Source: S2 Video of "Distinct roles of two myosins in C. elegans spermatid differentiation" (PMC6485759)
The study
The authors dissect spermatocytes from C. elegans males into culture medium and film them live through meiosis and spermatid differentiation, the stage at which haploid spermatids form and unneeded cellular contents are put into a residual body. They follow organelles and cytoskeleton, and ask what myosins do in the process.

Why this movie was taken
It is part of the basic description in control cells. Two connected secondary spermatocytes come from him-5 males (the control strain, used because it yields many males), with no drug treatment. MitoTracker Red (red) labels mitochondria. Three panels, from their appearance: transmitted light (left), MitoTracker Red (middle), overlay of both (right). Spinning-disk confocal, 100x objective; focus was adjusted as required to stay on the middle section of the cells. One frame every 10 s for 60 min; the printed clock is hours:minutes:seconds. Scale bar 5 µm. Temperature is not stated for this movie (20 or 25°C in the study).

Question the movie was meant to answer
Where are the mitochondria as the cells divide and differentiate, and does their distribution change over time?

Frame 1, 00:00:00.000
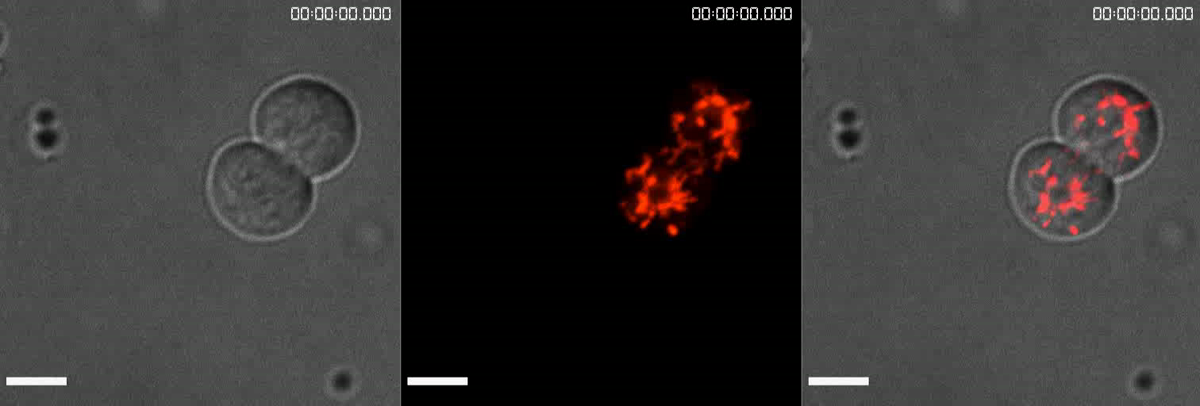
These are two sister secondary spermatocytes, the products of meiosis I, still joined where they meet and about to pass through meiosis II. In C. elegans, that division normally gives four haploid spermatids. Each keeps its chromatin, centrioles, mitochondria and the fibrous body-membranous organelles that carry major sperm protein, while ribosomes, ER, Golgi, actin and tubulin are left in a residual body. Sperm make almost no new protein after this, so whatever is sorted in must serve them until fertilization. The movie asks when and how the mitochondria end up on the spermatid side. MitoTracker Red is taken up according to membrane potential, but the common form, CMXRos, then binds covalently and can stay after potential is lost (PMC11083894). It therefore shows where mitochondria go better than whether they remain energized.

At the start, neither cell has begun to elongate or furrow: both are round, about 8–9 µm across, and no residual body is present. Their mitochondria form short tubules, branches and clumps spread through much of the cytoplasm, with no commitment yet to either future pole. In the lower cell they surround a small unlabelled centre, probably the space held by the chromosomes or the forming spindle, though neither is labelled. Fainter strands lie near the junction, so mitochondria are not excluded from there; whether any cross a cytoplasmic bridge cannot be told in this plane.

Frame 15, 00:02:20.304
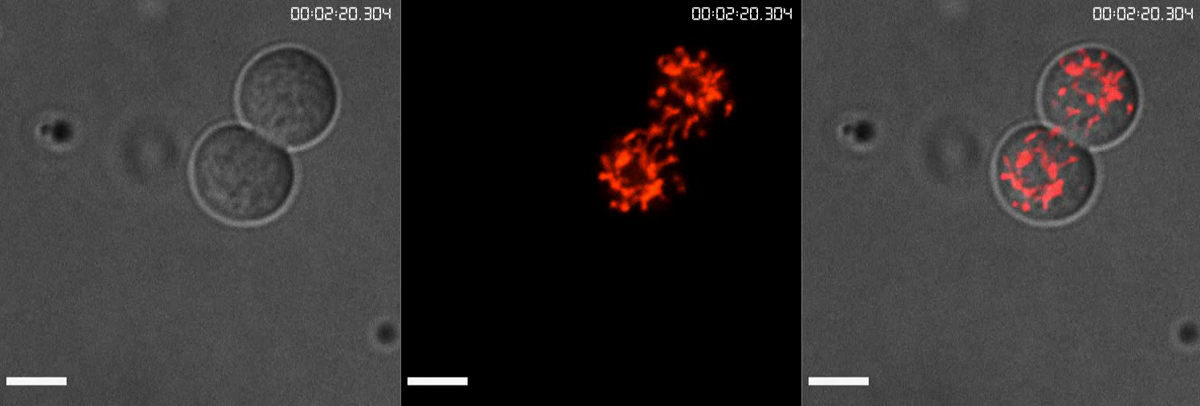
The two sister cells are still preparing for meiosis II: both remain round, with no elongation or furrow, while their mitochondria rearrange inside them. In the lower cell, the mitochondria now form a clearer ring around a wider unlabelled centre, with short tubules pointing outward. This ring persists throughout the interval, supporting the earlier idea that something large, probably the chromosomes and assembling spindle, excludes them. Microtubules may arrange the radial tubules, but neither spindle nor microtubules are labelled.

In the upper cell, the thick cluster along one side holds for about 90 s, then loosens into shorter rods and dots spread more evenly. That could reflect fission, untangling or cell rotation, and refocusing could contribute, so one optical section cannot establish fragmentation. Mitochondria near the junction also become sharper and more elongated along the line between the cells, but passage from one cell to the other is not shown. Neither cell has yet sorted its mitochondria to two poles.

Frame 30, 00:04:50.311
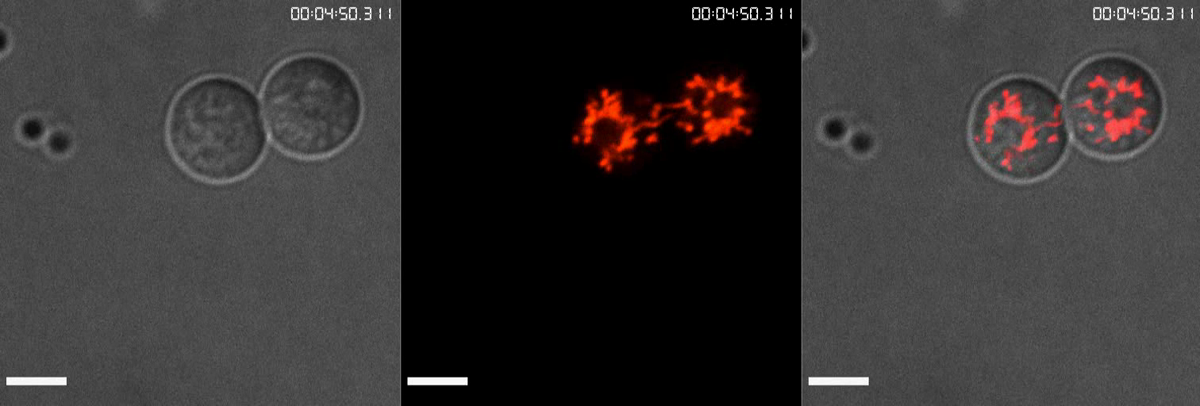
Both sister cells now hold their mitochondria in a collar around an unlabelled centre, so the two seem to be at a similar stage before dividing. The lower cell keeps its ring, and the upper cell's becomes clear from about 3 min onward. Each collar is narrower than its cell, leaving the outer cytoplasm sparsely filled. The centre is probably occupied by the chromosomes and spindle, with microtubules or crowding holding mitochondria around it. The upper cell's earlier loosening now looks more like part of this rearrangement than lasting fragmentation, and a long curled tubule appears briefly in the lower cell at 3:40.

Between the collars, mitochondria thin out to a few fine threads, and by the end at least one appears to span the contact. This suggests that cytoplasm remains continuous through a bridge left from meiosis I, though threads abutting from each side could look the same. The pair turns as a unit, consistent with firm attachment. Neither cell elongates or furrows, and no mitochondria have gone to poles.

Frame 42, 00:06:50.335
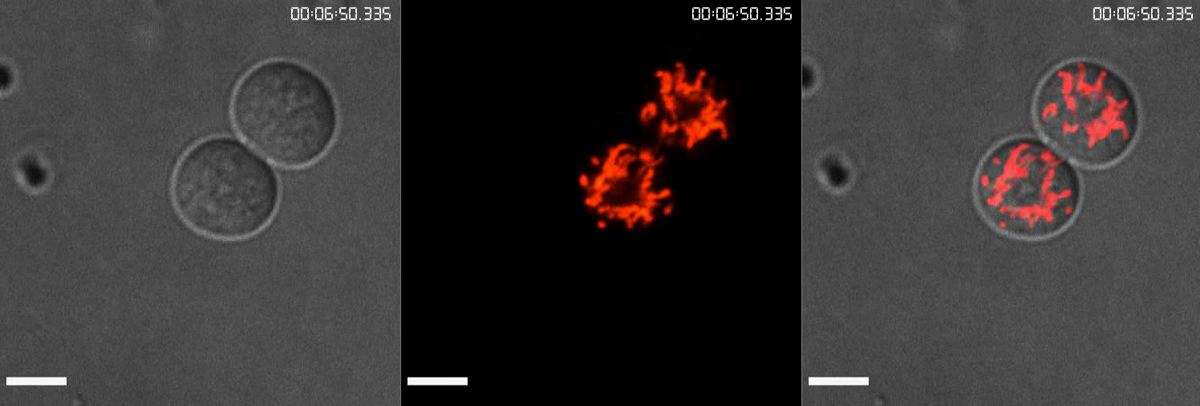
Both sister cells remain in the pre-division arrangement: mitochondria encircle an unlabelled centre, and neither cell elongates or furrows. Persistence of the rings through another two minutes supports a stable central obstacle, probably the chromosomes and forming spindle. What changes is their outline. The upper cell's compact ring, clearest around 5:10–5:30, becomes more irregular from 5:50, with longer tubules projecting outward, and the lower cell's mitochondria also spread more as radial rods and dots. The outer cytoplasm is therefore less empty than at 4:50. Microtubules radiating from the centrosomes could align these tubules, although a changed viewing angle or focus could also expose them.

The fine threads between the cells dwindle from two to one tapering strand, then to only a faint trace at 6:50. They may have retracted, thinned or left the plane as the pair turned, so this does not show that a cytoplasmic bridge has closed. Mitochondria still show no two-pole segregation.

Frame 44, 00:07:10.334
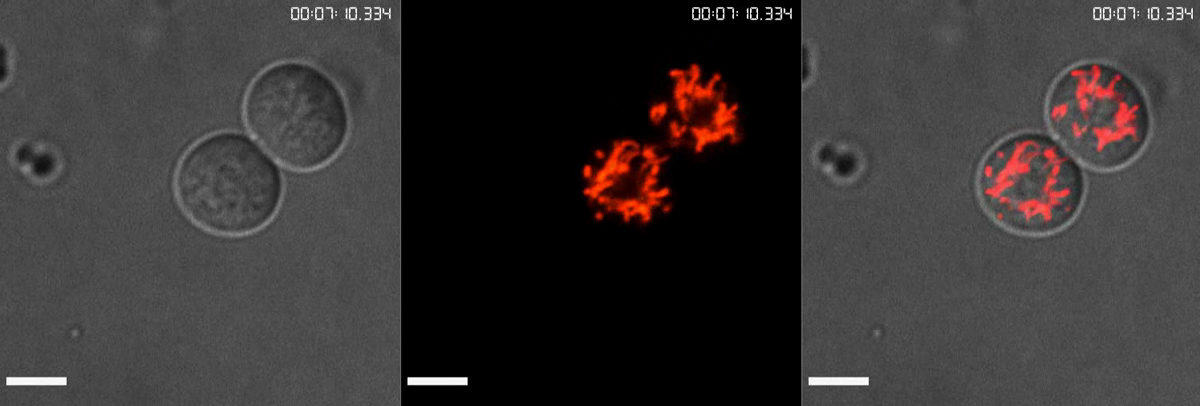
Both sister cells hold the pre-division arrangement, with mitochondria still collared around an unlabelled centre and no elongation, furrow or movement to two poles. The upper cell swings slightly around its contact with the lower one, mostly in the first 10 s, yet the distance between their centres barely changes, so they remain attached. Its mitochondria travel with it almost as a set: the same outward-pointing tubules and the small loop off to one side stay recognizable. The lower cell likewise keeps its ring and peripheral dots.

This coherence suggests that the mitochondria are held in a fairly stable cytoplasmic framework, probably by microtubules and crowding around the spindle, and that remodelling takes minutes rather than seconds. It also makes the upper cell's radial tubules less likely to be a momentary focus effect. A tapering tubule in the lower cell still points toward the junction, but no continuous thread crosses it in this plane.

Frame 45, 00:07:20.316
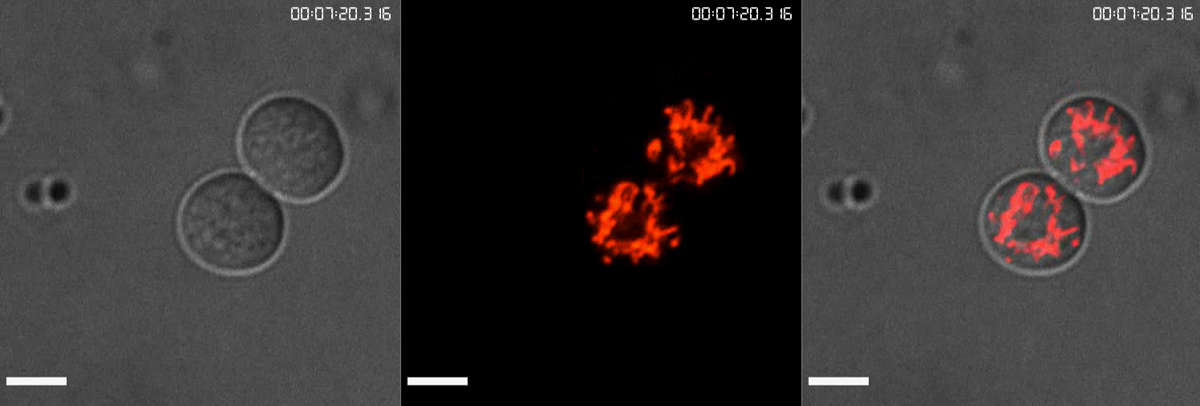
Neither sister cell moves on toward division in these 10 s: both stay round, with mitochondria collared around an unlabelled centre and no sorting to two poles. The whole pair shifts together with the debris in the medium, so that displacement is movement of the field rather than cell migration. The cells also pivot by a few degrees about their contact while their separation stays the same, again consistent with attachment.

Most individual mitochondria can be matched across the interval, including the upper cell's outward-pointing tubules and its separate clump off to one side. This supports the idea that the network is held in place, probably by microtubules and crowding around the spindle. Small differences, such as a clearer arch beside the junction and a longer-looking radial tubule in the lower cell, could be slight bending or a change of focal plane. Only faint signal lies near the contact, so mitochondrial continuity between the sisters remains unresolved.

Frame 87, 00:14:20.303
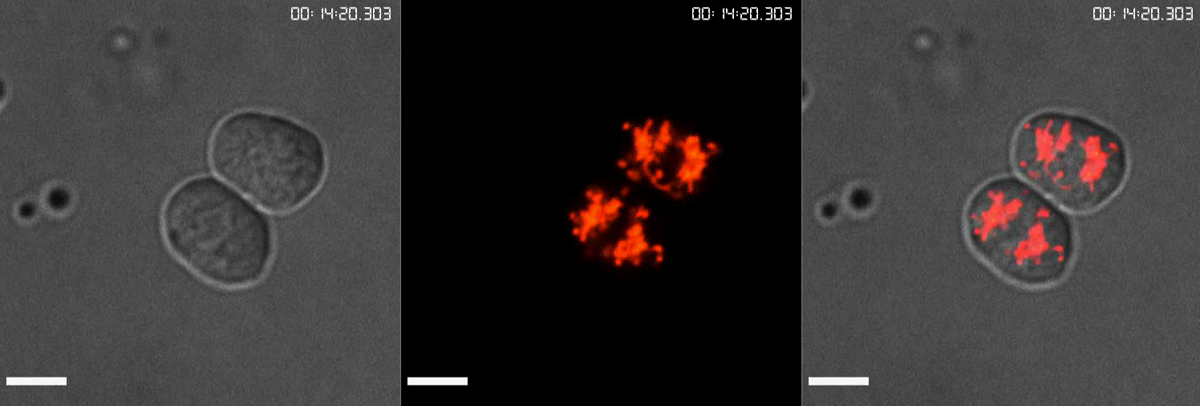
Both sister cells have begun dividing their mitochondria between two sides, the first sign in this movie of meiosis II partitioning. The lower cell leads: its ring breaks into two groups by about 10:50, and these are well separated by 14:20. The upper cell still has a ring at 10:50, opens into two flanks by 12:00, and at 14:20 keeps thin strands joining them along the side facing its sister. The group centres lie only about 4 µm apart in each cell; in the upper cell that spacing barely grows while the middle between them empties.

Each cell also lengthens along the axis joining its two groups, roughly parallel to a contact that has broadened and flattened. That match makes refocusing or rotation alone an unlikely explanation. Probably the bipolar meiosis II spindle is now in place and holds mitochondria at its two poles, by astral microtubules or by exclusion from its middle. Chromosome segregation need not have begun: in nmy-2 mutant cells of the same study with labelled histone, mitochondria already flank a single, undivided chromatin mass. No cleavage furrow is visible, so mitochondrial separation begins before visible cytokinesis, which would help give each future spermatid a share.

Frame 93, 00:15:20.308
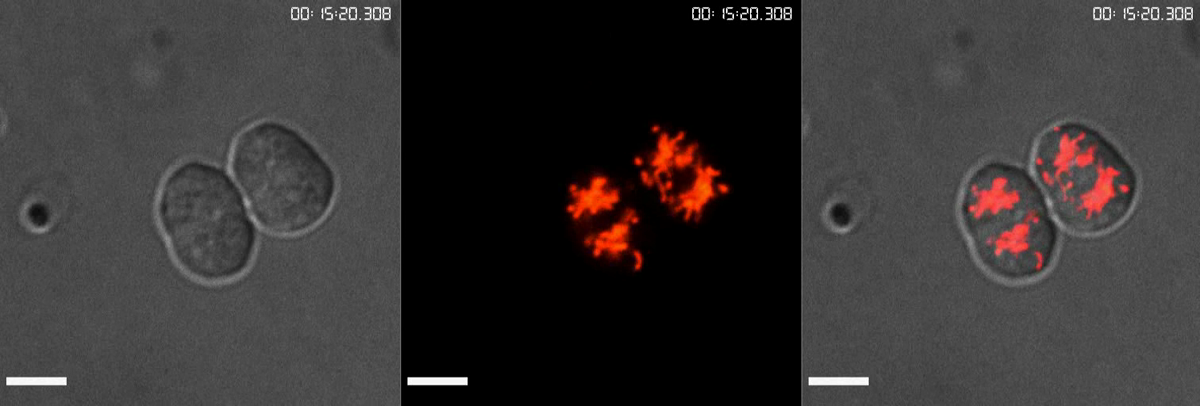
The lower cell stays ahead in meiosis II. Its two mitochondrial groups remain on opposite sides of a cleared middle, still about 4 µm apart, and its outline becomes a slightly narrower oval along the same axis. By 15:20 a shallow dent appears on its free side, level with the mitochondrial gap. This could be the first sign of a cleavage furrow, normally driven by an actomyosin ring, but it is too slight to call yet.

The upper cell is still catching up: the strands joining its two flanks on the side facing its sister become thinner and more broken, though a small loop persists there. The pair turns by roughly 25–30°, carrying both mitochondrial axes with it, so the partitioned arrangement is held firmly, probably by the spindle and its astral microtubules.

In the lower cell, the hooked tubule that has stood beside one group since about 10 min opens into a longer curved rod, reaching toward the cortex near that pole. It may be extending along a microtubule or lying more fully in focus.

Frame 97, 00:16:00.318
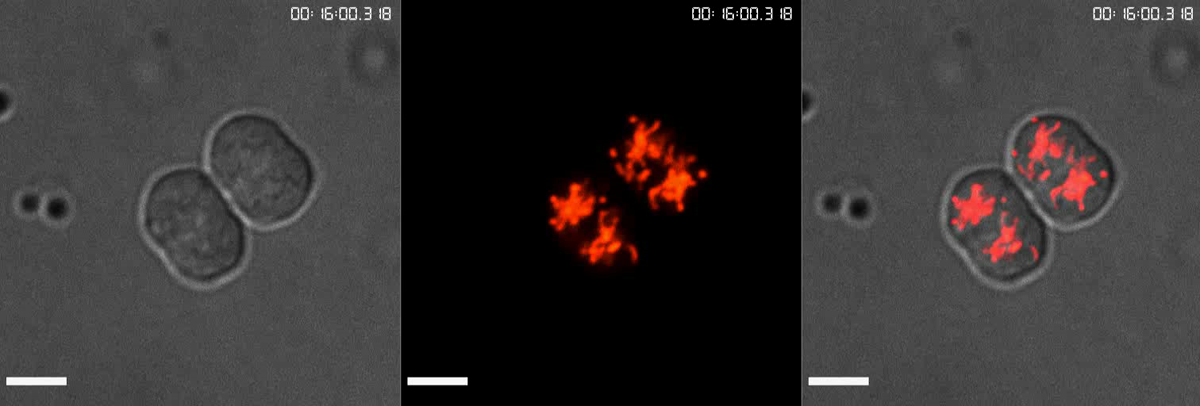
The lower cell has probably begun cytokinesis of meiosis II. The shallow dent on its free side persists and becomes more distinct, still level with the gap between its mitochondrial groups, even as the pair rotates. That makes the earlier hint of a furrow more convincing. Spindle signals probably position an actomyosin ring there, but neither is labelled. No matching dent is clear at the contact with the sister, so ingression may be one-sided or hidden by adhesion. The groups stay about 4 µm apart, as they have since 14:20, so the furrow first shows while their spacing is steady, with no sign yet of spindle elongation.

The upper cell is catching up: on the side facing its sister, the strand trailing between its flanks shortens into rods, opening a clearer gap. Short tubules still approach each other on its far side, so its partitioning is incomplete. In the lower cell, a small mitochondrion lies in the gap near the sister by 15:50 and remains, perhaps a straggler or one entering focus. The curved tubule stays beside its pole without obvious extension.

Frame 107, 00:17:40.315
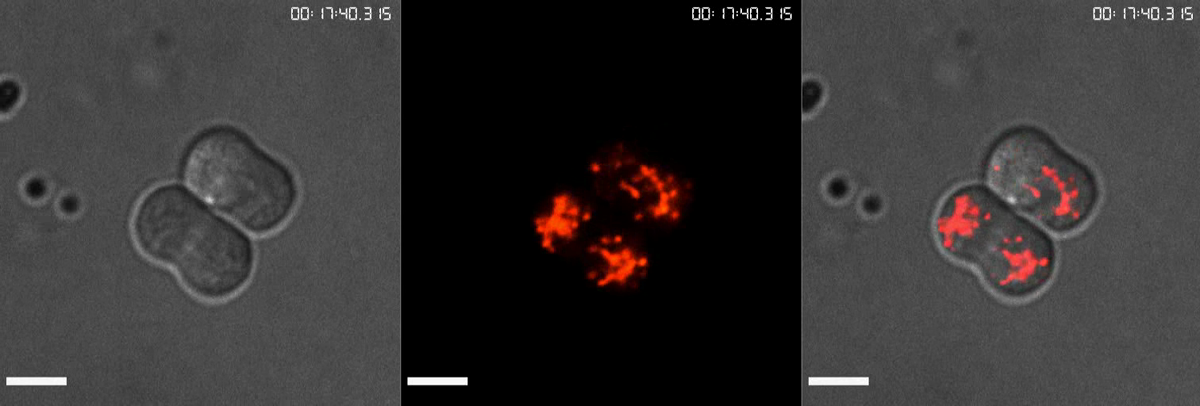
The lower cell is now clearly in meiosis II cytokinesis: its free side indents from a shallow dent into a distinct notch between its two mitochondrial groups, giving it a two-lobed outline. The groups move from about 4 to 6 µm apart in 100 s, roughly 1.3 µm per minute, after minutes at a steady spacing, and the upper cell's groups part as well, to about 5 µm while both are in focus. This onset probably marks anaphase II spindle elongation, running alongside constriction of an actomyosin ring, though neither is labelled. The lower cell's group farther from the upper cell opens into a curved cluster, perhaps around chromatin or a centrosome, and the curved tubule there shortens into dots.

The upper cell follows, with a shallow indentation on its free side by 17:40. Its mitochondria remain less cleanly parted: one group trails a strand along the contact at 16:50–17:20. That group then fades within 20 s while the cell stays intact, more likely leaving focus as the cell tilts than losing membrane potential. A small rod remains near the middle, so complete partitioning cannot be claimed.

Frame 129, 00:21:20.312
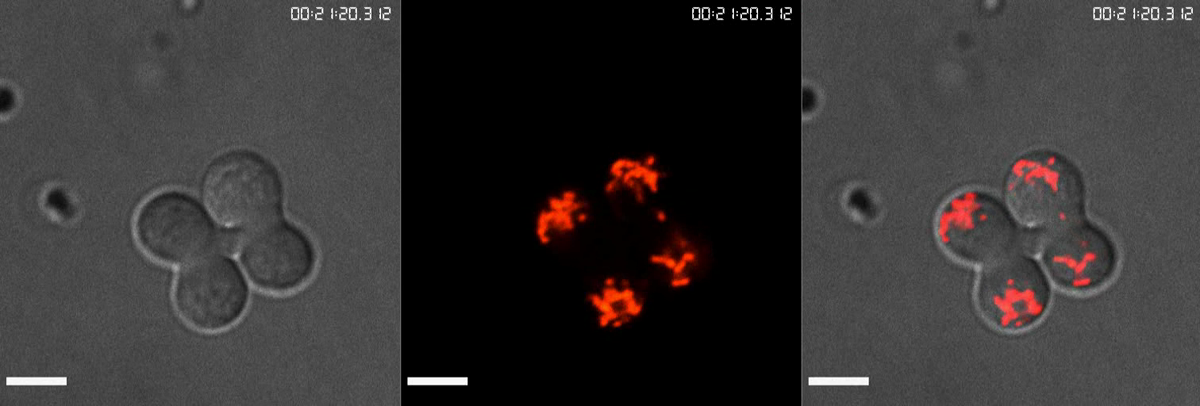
Both secondary spermatocytes have carried meiosis II cytokinesis far enough to form four rounded lobes, the prospective spermatids, each with its own mitochondria. The lower cell's furrow deepens first and a boundary crosses it by about 19:30. The upper cell tilts until one half lies largely out of the plane, then returns by 20:40 with a deep constriction. Its missing mitochondrial group reappears brightly, supporting the earlier view that it left focus rather than lost membrane potential. Whether either division is complete, or narrow bridges remain, cannot be told.

The lower cell's groups move from roughly 6 to 8–9 µm apart, and in most lobes mitochondria lie toward the outer side, leaving the cytoplasm near the division sites nearly empty. Anaphase spindle elongation and astral microtubules probably carry them there. This polarity could later favour their retention in spermatids, but no distinct residual body is visible. One small mitochondrion lingers near the upper cell's constriction, so partitioning is not perfect. The lowest group opens into a small ring, perhaps around chromatin.

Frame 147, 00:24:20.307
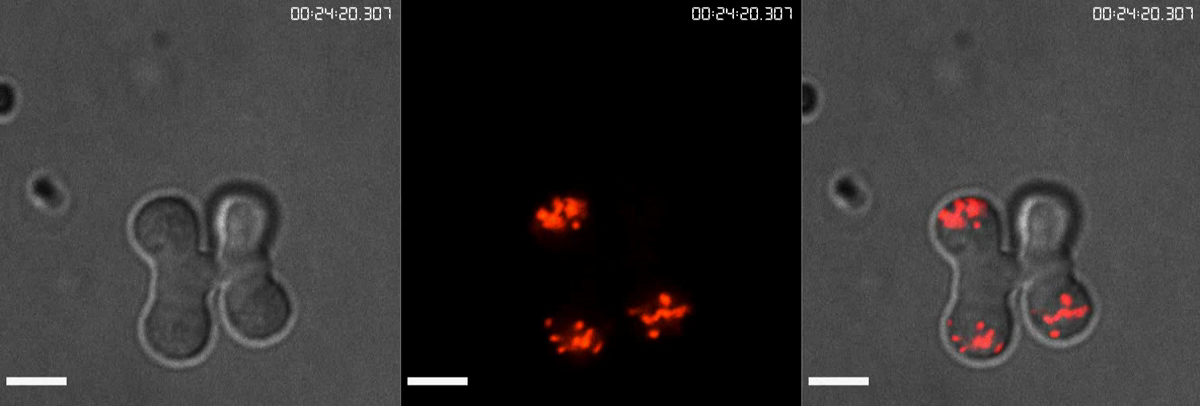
The lower cell's two halves now share a broad cytoplasmic middle instead of being pinched apart, so the boundary I noted at 19:30 did not mark lasting separation. From about 21:50 its deep notch opens into a shallow waist, and by 24:20 a wide, mitochondria-free segment joins the two ends. The furrow has probably relaxed or regressed, although turning of the cell could exaggerate this. In *C. elegans*, meiosis II cytokinesis is known to be incomplete or to regress as the residual body forms between the spermatids; this middle zone may be its beginning, but no distinct body has bulged out yet.

The cell's mitochondrial groups move from roughly 9 to 11 µm apart and occupy the distal ends, strengthening the outward polarity. The lowest ring becomes scattered dots, through rearrangement or a changed view.

In the upper cell, the groups likewise part from roughly 9 to 10 µm, but the small mitochondrion near the constriction stays behind in the middle, dimming until about 23:50. One group then fades unevenly and vanishes as its lobe tilts out of focus, so loss of membrane potential need not be invoked. Its partner stays bright as a branched cluster. The straggler disappears from view in the same tilt, so its fate is open.

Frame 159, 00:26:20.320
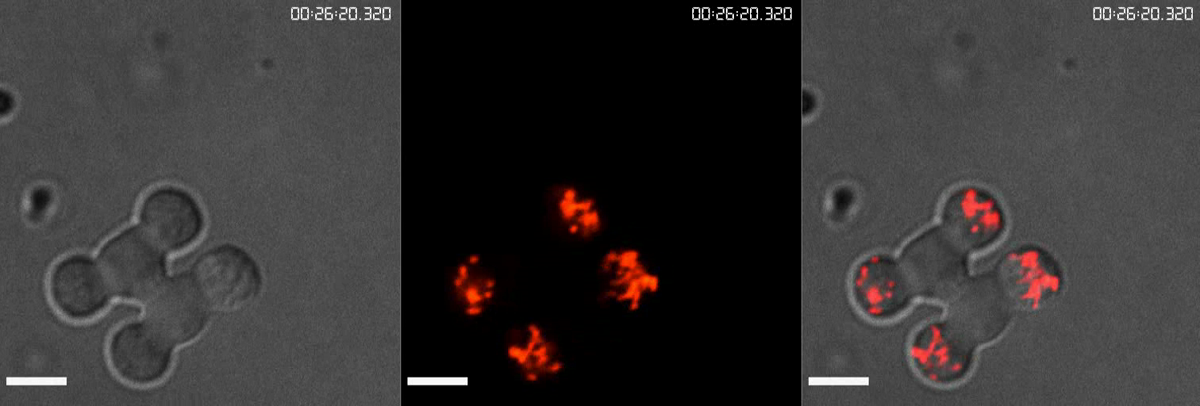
Both cells are now forming residual bodies: each has a broad middle free of bright mitochondria, with a rounded prospective spermatid at either end. The constrictions no longer lie at one midline furrow. They deepen where each spermatid meets the middle, so by 26:20 four rounded buds surround two adjoining central masses. The upper cell, deeply pinched at 20:40, now has the same wide middle as its sister, making furrow regression a better explanation than viewing angle alone. The middles also meet along a broader face, but fusion cannot be judged. The group turns by about 45° after 25:40, so that the former lower cell now lies uppermost.

Mitochondria stay within the buds, and that cell's groups remain about 11 µm apart. Outward sorting therefore largely preceded this budding. What retains them is unknown. Astral microtubules are a weaker candidate now, because in C. elegans tubulin complexes leave the anaphase II centrosomes for the spermatid–residual body junctions (PMC9713428). Myosin II probably helps expand the middles: in another control pair of this study it spreads from the furrows over the residual-body cortex.

The former upper cell's missing group returns, faint at 25:00 and bright by 25:40, confirming that it had left focus. Its straggler shows only as a faint smudge in the middle, near the neck of that spermatid, and is not distinct by 26:20.

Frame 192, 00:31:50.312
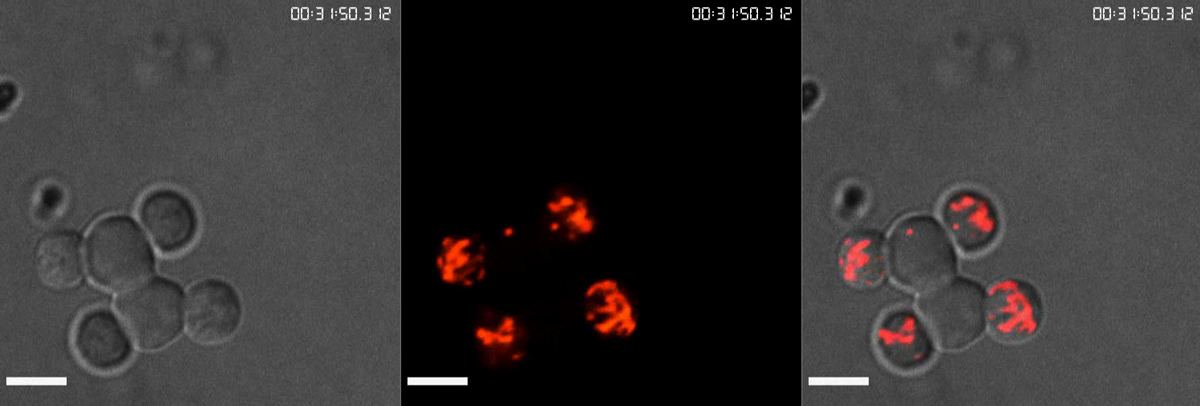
Both residual bodies have taken shape: each mitochondria-poor middle rounds into a smooth body about 6 µm across, with two spermatids attached and increasingly distinct boundaries between them from about 28:10. Cortical tension and membrane constriction at the necks probably drive this, but pivoting spermatids remain attached, and narrow bridges cannot be excluded. The residual bodies also keep a boundary where they meet, and their contact is narrower than at 26:20, so there is no sign of fusion.

Almost all visible mitochondria stay in the spermatids, and sister groups remain about 10–11 µm apart, so the partition established earlier is being maintained rather than extended. The exception is one small mitochondrion near the margin of the upper residual body. It appears faintly at about 27:30, is bright from 27:50, is nearly lost at 31:00 and is visible again by 31:50, probably moving through the focal plane. This residual body belongs to the original lower cell, now uppermost, so the dot is not the straggler seen earlier in the original upper cell. Its source is not resolved. It keeps its label, but the dye may persist after potential is lost, so this does not show that it remains energized.

